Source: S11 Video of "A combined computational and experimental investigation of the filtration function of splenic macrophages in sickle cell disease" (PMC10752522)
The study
The authors combine microfluidic experiments with particle-based simulations to study how macrophages capture and hold red blood cells (RBCs) from patients with sickle cell disease, varying oxygen, flow velocity, hematocrit, RBC shape and RBC-RBC interaction.

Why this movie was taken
It is the experimental recording for the part on RBC-RBC interaction, to be compared with simulations with and without it. Human THP-1 macrophages (PMA-differentiated, 16-22 µm across) sit on the channel floor; IgG-treated RBCs from homozygous (HbSS) patients, washed and diluted in PBS (hematocrit about 1-2%), are perfused over them at 37°C. Hypoxia is set by gas (2% O2, 5% CO2, balance N2) through a permeable membrane. Single greyscale transmitted-light view on an inverted microscope, with no fluorescent marker. The companion simulations use about 150 µm/s around the macrophages. No clock or scale bar is printed; frame interval and flow direction are not stated, and many frames are duplicates.

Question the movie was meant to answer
Under hypoxia, how do flowing sickle RBCs interact with macrophages and with one another, and does RBC-RBC interaction affect how many are retained?

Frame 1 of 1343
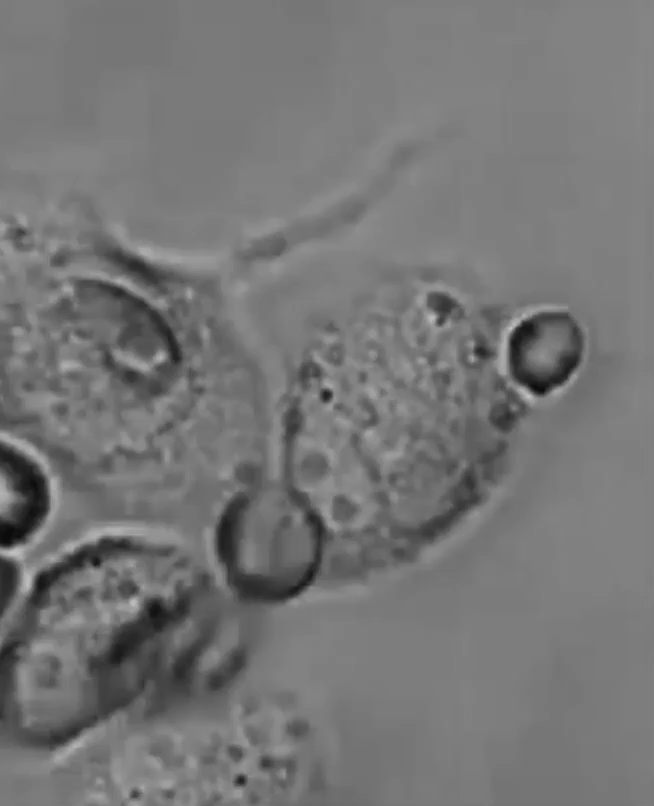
The system is a small model of the spleen's red-cell filter. THP-1 macrophages hold on to the channel floor while IgG-coated sickle RBCs are carried past. From other work, Fcγ receptors on the macrophage bind the IgG and can trigger actin-driven engulfment. At low oxygen, HbS polymerises inside the RBC, stiffening and often distorting it, and can make the membrane more adhesive. Retention depends on whether these bonds withstand the drag of flow. The experiment asks whether a captured RBC also helps or hinders the capture of others.

The macrophages are already well attached: several are spread and granular, one shows a clear nucleus, and a long, thin process reaches out into the channel. Their vesicles and dark inclusions could be phagosomes, but their contents cannot be identified here. One compact, slightly angular RBC sits against the outer margin of the central macrophage, its free side exposed to the medium. It has a complete outline, so it appears bound rather than engulfed; its angularity fits HbS polymerisation but does not prove it. A larger round body, probably another RBC, lies where macrophages meet, and other dark-rimmed cells sit at the cluster's far side. No RBC-RBC contact is evident at the exposed RBC, and a single frame cannot show how firmly it is held.

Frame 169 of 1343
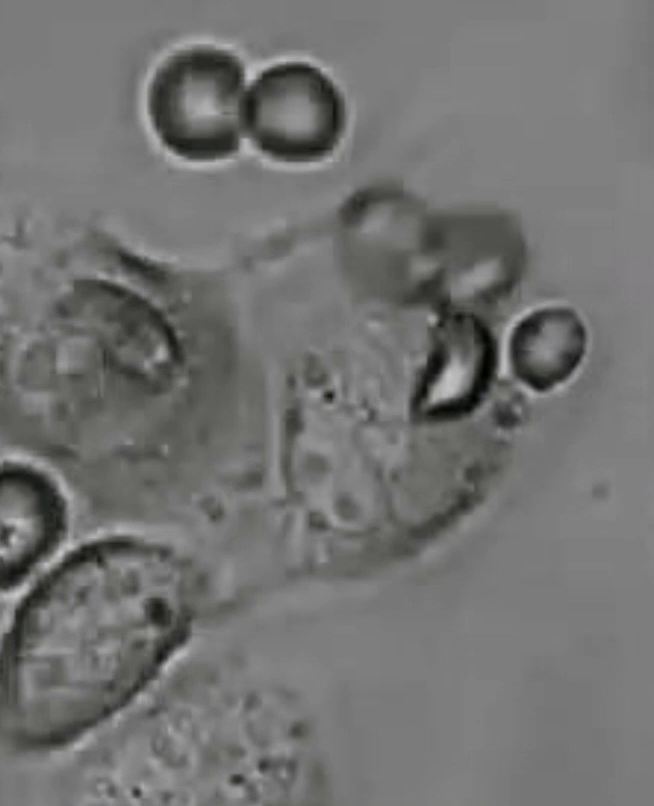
The macrophage filter is now selective: most RBCs slip over it, some creep, and a few stop. RBCs that can be followed between views drift from the lower-left macrophage toward the central one's outer margin, so the small marginal RBC sits on that macrophage's lee side. It stays in place as other cells go by, so its bonds are withstanding the drag, and it shows no sign of engulfment. The larger round body at the macrophage junction soon left.

On the neighbouring macrophage, three touching, dark-rimmed cells, probably RBCs, crept along in a file for most of the interval, moving much less than a cell's length per view. Such slow rolling suggests weak IgG–Fcγ receptor bonds that keep breaking and re-forming. The first two then left abruptly, while the third stopped at that macrophage's junction with the lower-left one and has held.

A crescent-shaped RBC also arrived over the central macrophage and has kept its position. Its shape fits HbS polymerisation. A narrow gap separates it from the first RBC, so it seems anchored to the macrophage, although slowing by its neighbour is possible.

Two blurred RBCs now overlap the crescent's edge from a different height, so this may be overlap in projection. A touching pair in the open channel has stayed together over successive views while drifting, so RBCs can travel attached or side by side.

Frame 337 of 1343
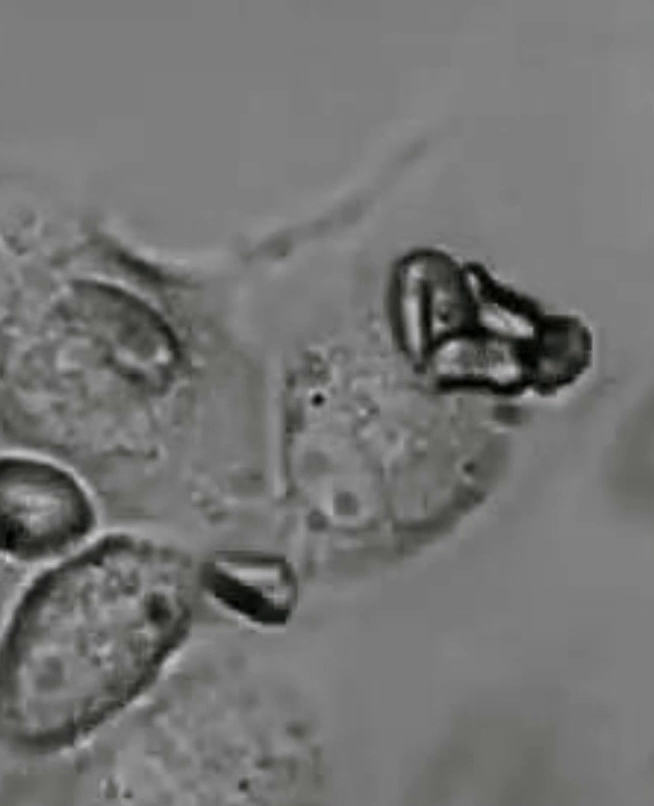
The macrophage's captured RBCs have become a small trap for others. A round RBC ran into the crescent, and by the next view a third RBC lay beside it while the crescent had pivoted without detaching, its free end now reaching the marginal RBC: it was tethered at a limited patch rather than glued along its length. The third cell then held its place while other RBCs passed over the same macrophage without staying.

Contact with held cells usually failed to capture. A rod-shaped RBC lay across the third cell, swung to its tip and was carried off, and a large bumpy RBC pressed on the crescent and left. Just afterwards a different elongated RBC appeared in the wedge between the third cell and the marginal RBC and has stayed, giving a tight cluster of four.

That cell's contact with cells already held suggests that neighbours help retain it, by blocking its path, sheltering it from drag, or adhering; hidden macrophage contact remains possible. The rigid, elongated shapes fit HbS polymerisation. The marginal RBC now looks darker and more angular, probably tilted or overlapped, and engulfment is not evident.

The blurred pair left promptly, so its overlap was not lasting adhesion. Another angular RBC has just reached the macrophage junction, its retention untested.

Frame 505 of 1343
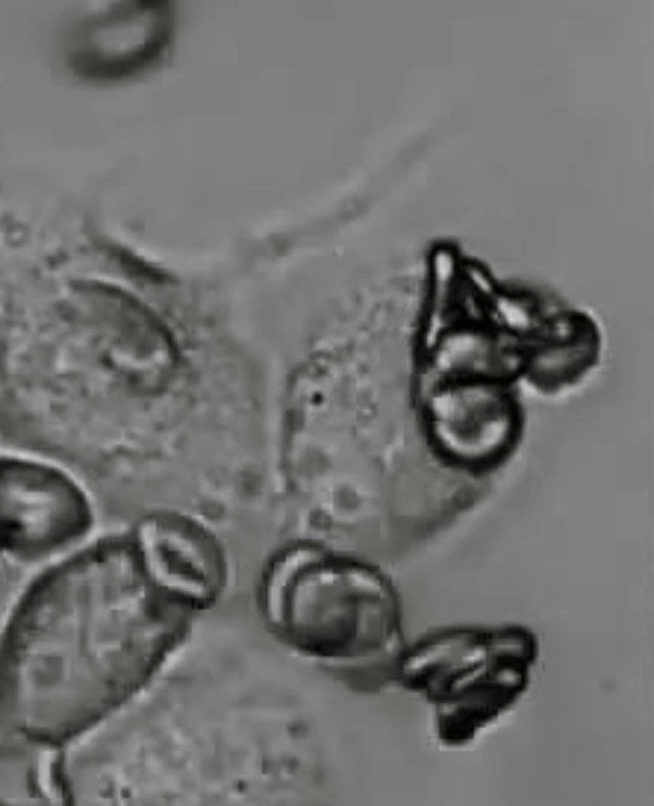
The captured RBCs are still acting as a secondary trap, but a selective one. The cluster of four held while several RBCs swept over it. A rod-shaped RBC passed along its macrophage-facing side and over its tip and left, and as it did so the third cell became narrower and more upright, probably tipped edge-on: a held cell can be turned without releasing.

The next capture came out of a travelling pair. Two touching round RBCs moved along the central macrophage's margin over several views and reached the cluster together; one, disc-like, lodged against the cluster's side and has stayed, while its partner was carried on. Its shape shows no obvious sickling, so retention here does not require a visibly distorted cell. Their contact was too weak to keep the partner. Shelter, obstruction, RBC–RBC adhesion and the disc's own IgG–Fcγ receptor bonds could all contribute to its hold.

A large RBC clump also lingered over the neighbouring macrophage's nucleus for three views, changing shape as it moved across, then left: slow rolling, but no lasting bond. The angular RBC at the macrophage junction left quickly.

Now overlapping round RBCs touch a clump of angular ones beyond the central macrophage's margin, and another RBC overlaps the lower-left macrophage; whether they stay is unknown. Engulfment is still not evident.

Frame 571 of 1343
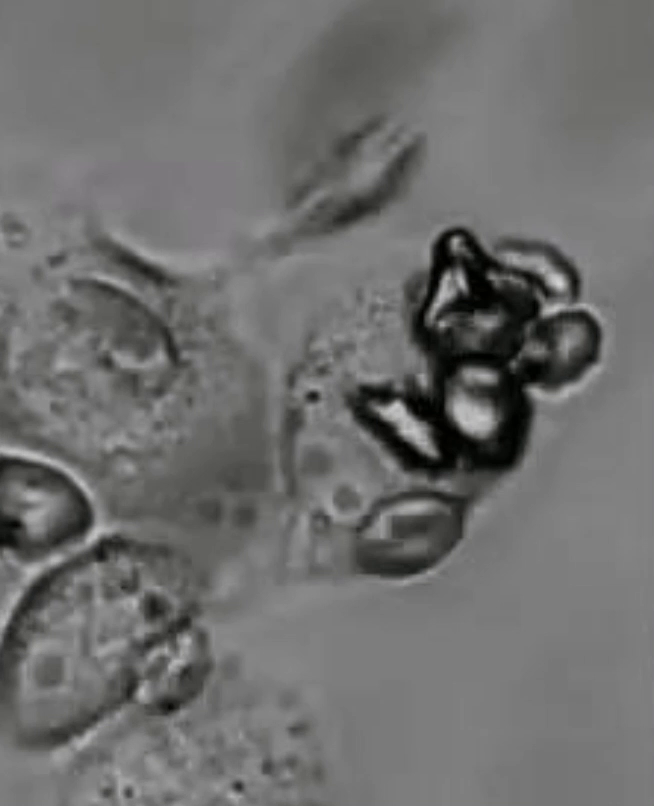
The captured cluster is still gathering RBCs, now on its macrophage side too. A jagged, elongated RBC lodged against the round disc-like cell and held while others swept past. Its spiky outline fits HbS polymerisation. Because it lies over the macrophage while touching a captured neighbour, IgG–Fcγ receptor bonds, obstruction and RBC–RBC adhesion could all hold it. Slightly earlier, RBCs in small groups swept over the cluster and a paler, folded RBC stayed on its outer side when they were gone. It is probably a new capture, though a held cell turning over is possible, because the upper cells changed arrangement at the same moment.

The overlapping round cells, the angular clump and the RBC on the lower-left macrophage all left quickly, as did a cell that briefly overlapped the cluster's upper edge. RBCs touching each other are therefore not retained unless something anchors them.

Most recently, the disc-like cell and upper group darkened and the jagged cell narrowed, suggesting that new RBCs overlie them or that held cells are tilting. A smooth oval RBC now overlies the macrophage's margin, its retention untested. The marginal RBC is again clearly whole and outside.

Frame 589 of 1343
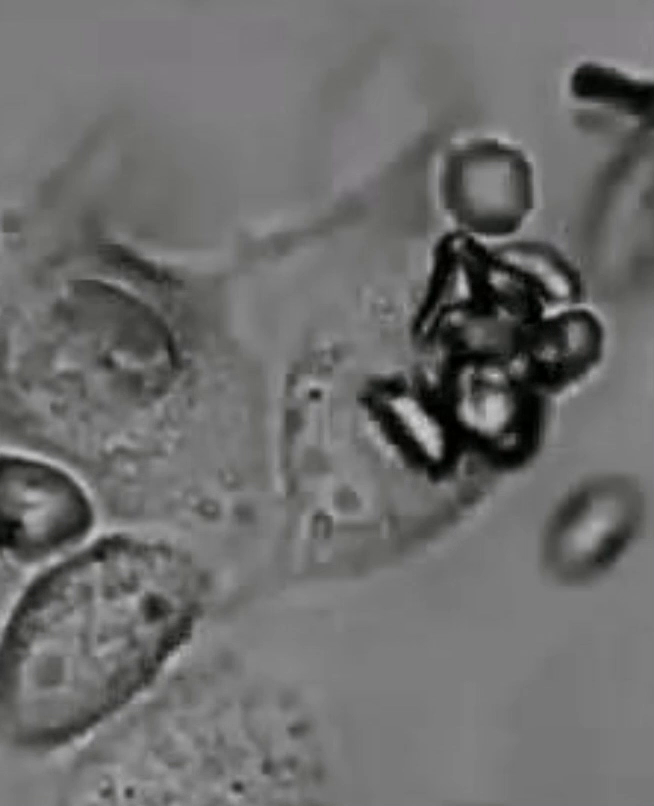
The captured cluster held its members but gained no confirmed new one, so contact with it often fails to become capture. The smooth oval RBC left the macrophage's margin promptly. Another RBC touched the cluster's outer side and then left, and a clump of dark RBCs crossed the macrophage, reached the jagged cell and was swept on. The clump's loss despite contact suggests that any RBC–RBC attraction here is too weak, or too slow to form, to resist the drag unless a cell also finds shelter or binds the macrophage.

After the clump passed, the jagged cell sat slightly more upright and, with its disc-like neighbour, had shifted outward, while the cluster's upper tip stayed put. The lower pair can therefore yield a little without release, probably through a collision or changing drag on flexible tethers.

A round RBC now touches the upper tip; its retention is untested. The macrophage shows no visible engulfing response.

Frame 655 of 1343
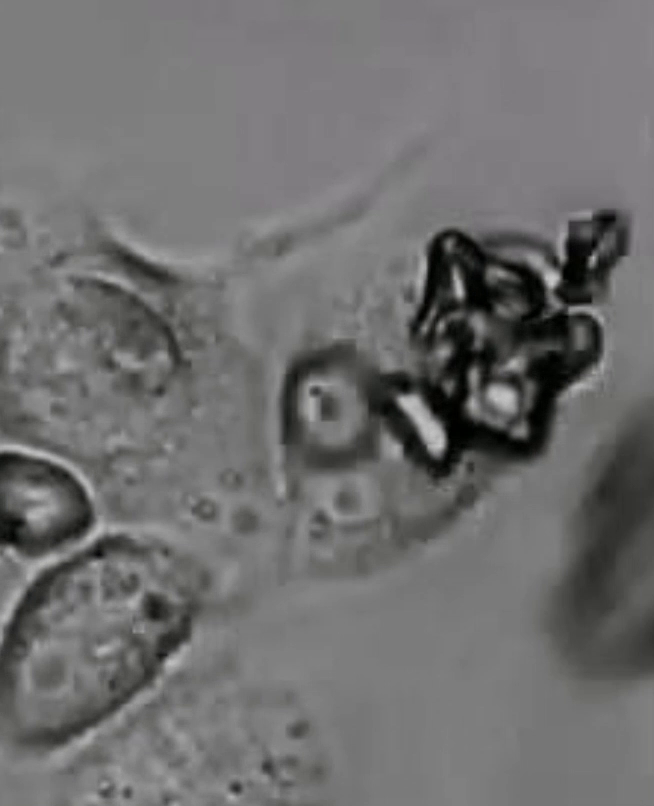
The captured cluster is now saturated or highly selective: through most of this interval it kept every member and its arrangement while visitors failed to stay. The round RBC at its upper tip left promptly, as did an oval cell that later touched the same place and another overlapping the macrophage-facing side. A bumpy RBC clump then reached the lower edge and was also swept on without visibly changing the cluster, again showing that touching held cells is usually not enough for capture.

A dark, round RBC next overlay the marginal RBC and was gone by the following view. Only then did the marginal RBC look partly buried and joined to its inner neighbours by darker material. The collision may have pushed or tilted it inward, or a new cell may overlie the gap; nothing has evidently been released.

Two candidates have just arrived: a dark, angular RBC in the notch on the cluster's outer side, where shelter could help it, and a round RBC over the macrophage, beside the jagged cell, where Fcγ receptors could also bind it. Its sudden appearance argues against it being an engulfed cell. Retention of both is untested.

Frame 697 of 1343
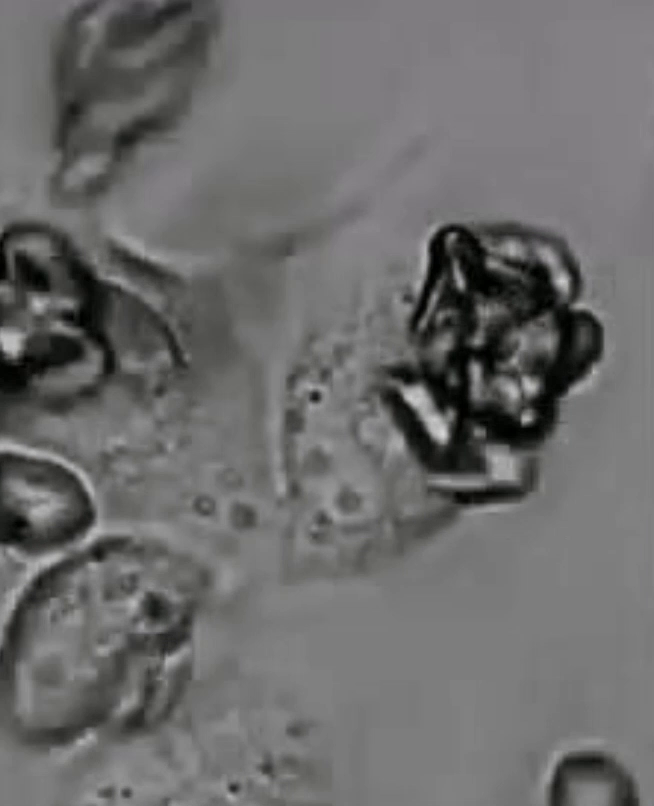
The captured cluster keeps its hold while most arrivals fail, but its outer part has now been remodelled. The last two candidates, the angular RBC in the outer notch and the round one over the macrophage, left at once, so neither shelter nor a position over the macrophage was enough in such a brief encounter. The cluster then stayed unchanged as single and paired RBCs passed. Late in the interval its outer-middle part became more filled and facetted and has kept that look: probably a new RBC wedged among the held ones, though collision-driven tilting is possible. A flat, elongated RBC now lies along the lower edge beside the jagged cell, its retention untested.

A compact RBC clump has also reached the neighbouring macrophage's nuclear region. Clumped cells stay there in the latest views with a changed arrangement, which could mean rolling on weak tethers or replacement by another clump. If it holds, a second trap would be forming. The marginal RBC, the first one held, still projects from the outer side as a small rounded knob, so it remains outside the macrophage, and engulfment is not evident.

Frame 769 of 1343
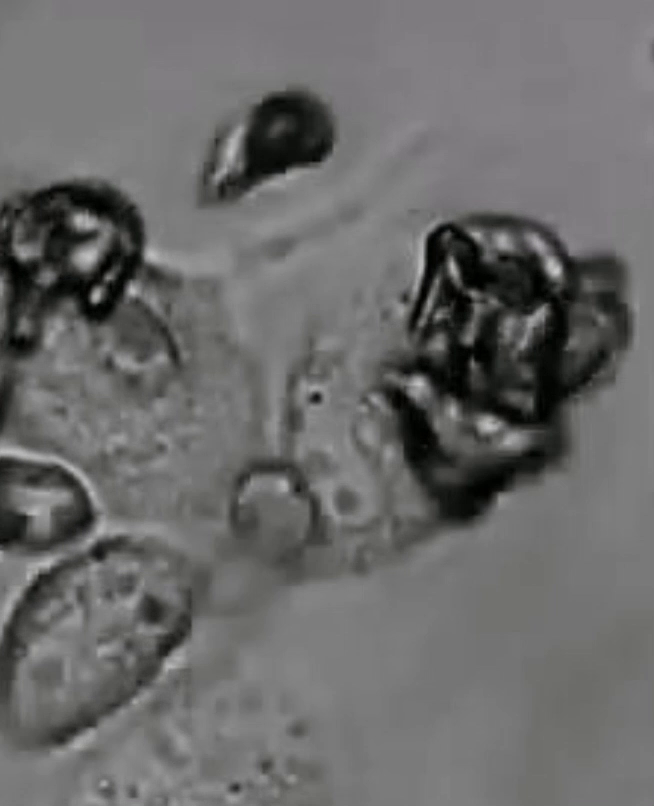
The filter now has a second trap. The RBC clump over the neighbouring macrophage's nuclear region has held on as other cells swept by. Its two stacked cells stayed still at first, then over a few views the clump turned, elongated and folded into a rounded mass shifted off the nucleus toward that macrophage's edge. Moving without leaving suggests a few flexible tethers, probably IgG–Fcγ receptor bonds, that let drag rotate the clump; exchange of one of its cells is possible.

On the central macrophage, the flat RBC stayed along the cluster's lower edge for most of the interval, even after a round cell briefly overlapped it, so it counts as a capture. The facetted outer-middle part also persisted, favouring a wedged RBC. Cells touching the upper and outer edges left again.

Only in the latest view does the lower edge look darker and bulkier, and a paler RBC overlie the outer side; overlap, tilting or new capture cannot yet be separated. A round RBC at the macrophage junction is likewise untested. Engulfment is still not evident.

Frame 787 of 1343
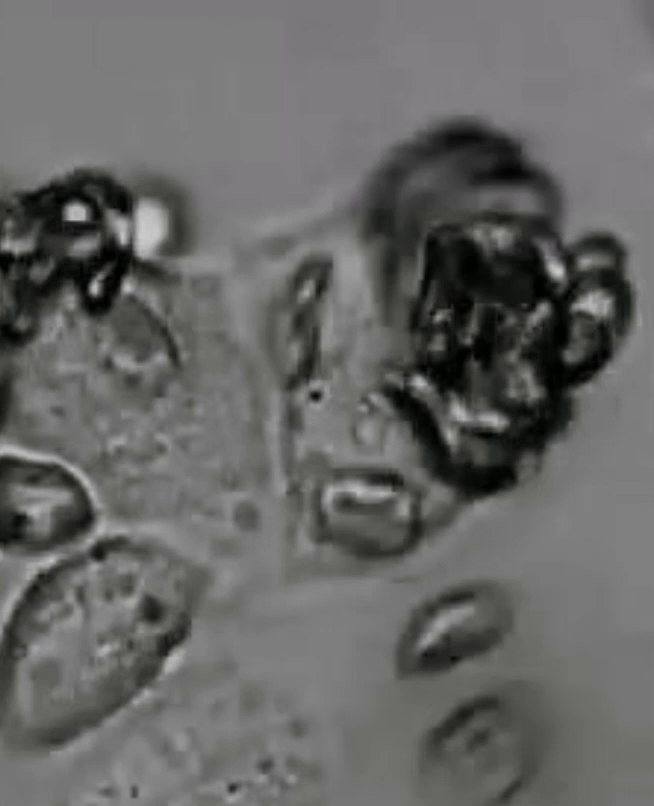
The captured cluster has probably extended outward by RBC-RBC contact. The paler RBC on its outer side has stayed put, now resolving into two rounded lobes, so it is either a pair or one folded cell. It touches held RBCs and lies away from the visible macrophage surface, so adhesion or shelter from its neighbours probably holds it, though a hidden process beneath could also bind it. The dark lower edge has also persisted while drawing into a more compact shape. This fits an added or reoriented RBC pressed against the group.

Retention is still selective. The round RBC at the macrophage junction left promptly, and a dark oval cell and a pale disc touching the upper edge were swept on. The second trap held its rounded mass until a new RBC reached it in the latest view.

A large RBC clump, blurred and so at another height, now overlies the cluster's top, and an elongated and a folded RBC lie over the central macrophage. All are untested, and engulfment is not evident.

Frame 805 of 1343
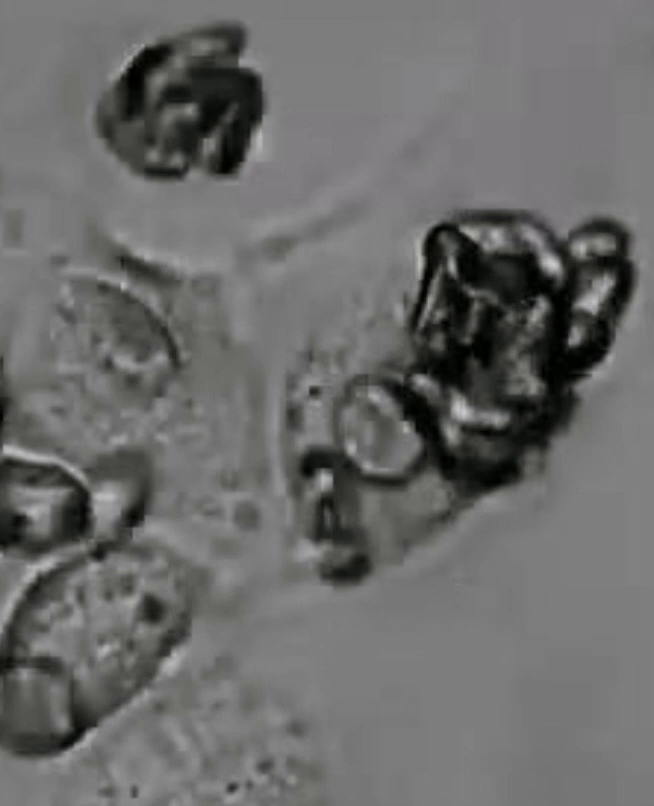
The second trap has failed: the RBC clump on the neighbouring macrophage held through most of the interval, then left abruptly between two views, exposing the nucleus beneath. Its clean departure shows those cells were still outside, not engulfed, while the macrophage kept its place and outline. The bulky clump probably caught more drag than a few IgG–Fcγ receptor tethers could bear, so RBC-RBC attachment may promote loss as well as capture. A compact clump now lies just beyond that macrophage's margin. It could be the released mass, or a passing clump that knocked it loose.

The central cluster kept its framework and the two-lobed outer addition, strengthening the case for capture there, while the blurred clump over its top left promptly. A round RBC touched the lower edge for several views; a similar one now sits farther along that edge, either the same cell rolling or a replacement. An upright, probably edge-on RBC beside it and new arrivals near the other macrophages remain untested.

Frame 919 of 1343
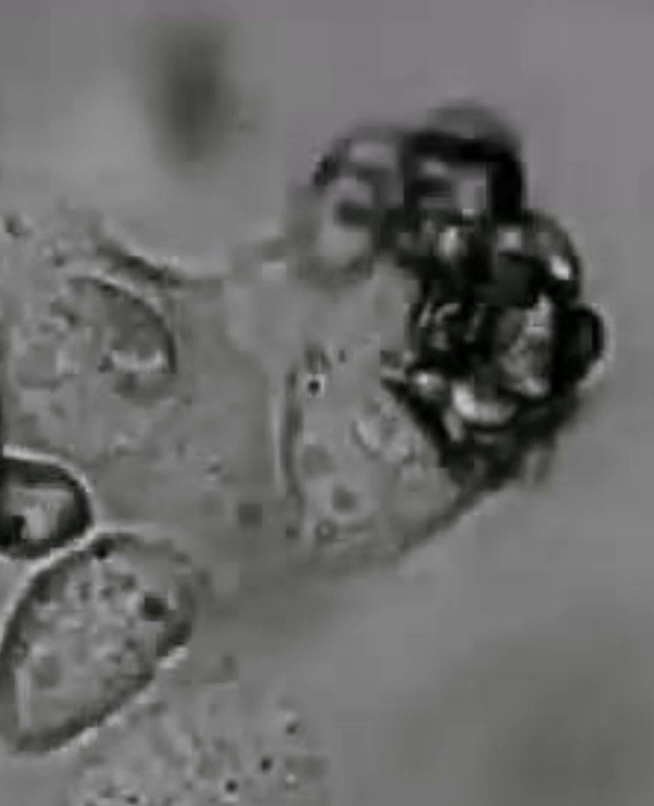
The captured cluster has lost its outermost addition while its core, and its first captured RBC, held. The two-lobed RBC mass stayed through the early part of the interval, then disappeared between two views. What it left exposed is a small, dark knob with nearly the place and shape that the marginal RBC had before the mass covered it. The whole addition was therefore probably torn away, and the founder RBC beneath it stayed. Cells held mainly by other RBCs, exposed at the rim, probably have weaker anchorage than those bound to the macrophage or wedged inside.

Contact with the macrophage was not sufficient either. The round RBC crept a little farther along the cluster's macrophage side and then left, as did the upright one, exposing the macrophage's intact, granular surface. A later touching pair over the same region was also swept on. The clump beyond the neighbouring macrophage departed, and a large, spindle-shaped clump passed the central macrophage's margin without staying.

A partly blurred RBC clump now overlies the cluster's upper end, hiding its tip. Whether it adheres, drags members loose or simply passes is untested; engulfment is still not evident.

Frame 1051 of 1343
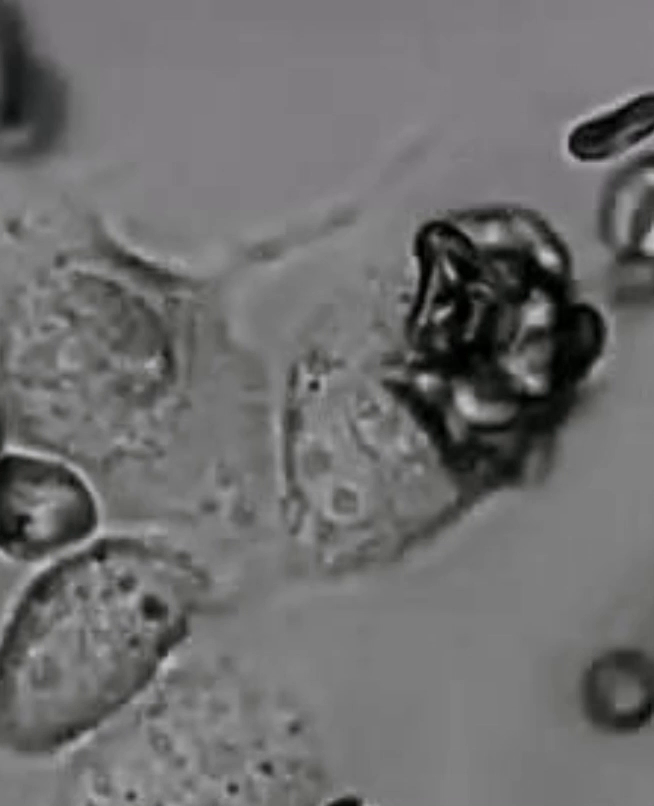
The captured cluster has reached a plateau: it lost no visible member and gained none. The RBC clump over its upper end left promptly without pulling away the tip, and the cluster then kept nearly the same arrangement throughout. The knob, probably the first captured RBC, also held. The held RBCs are probably jammed together and braced by the few bound directly to the macrophage.

Even long contact did not ensure capture. Late in the interval an RBC beside the cluster's tip appears to have turned edge-on, pivoted over the tip and slid along the top through several views before leaving. Its slow passage against held cells suggests friction or weak RBC–RBC adhesion, too weak to stop it at an exposed edge.

New capture also failed on the macrophages. Single RBCs, a pair and a large clump crossed them, including bare parts of the central one, and left. Several visitors were sharply focused, so passing too high is unlikely to explain every failure. Brief contact, uneven IgG coating or few accessible Fcγ receptors could each limit bonding.

A paler RBC has just appeared beyond the cluster's outer side, touching no visible macrophage body, its retention untested. The macrophages keep their outlines and thin process, with no visible engulfment.

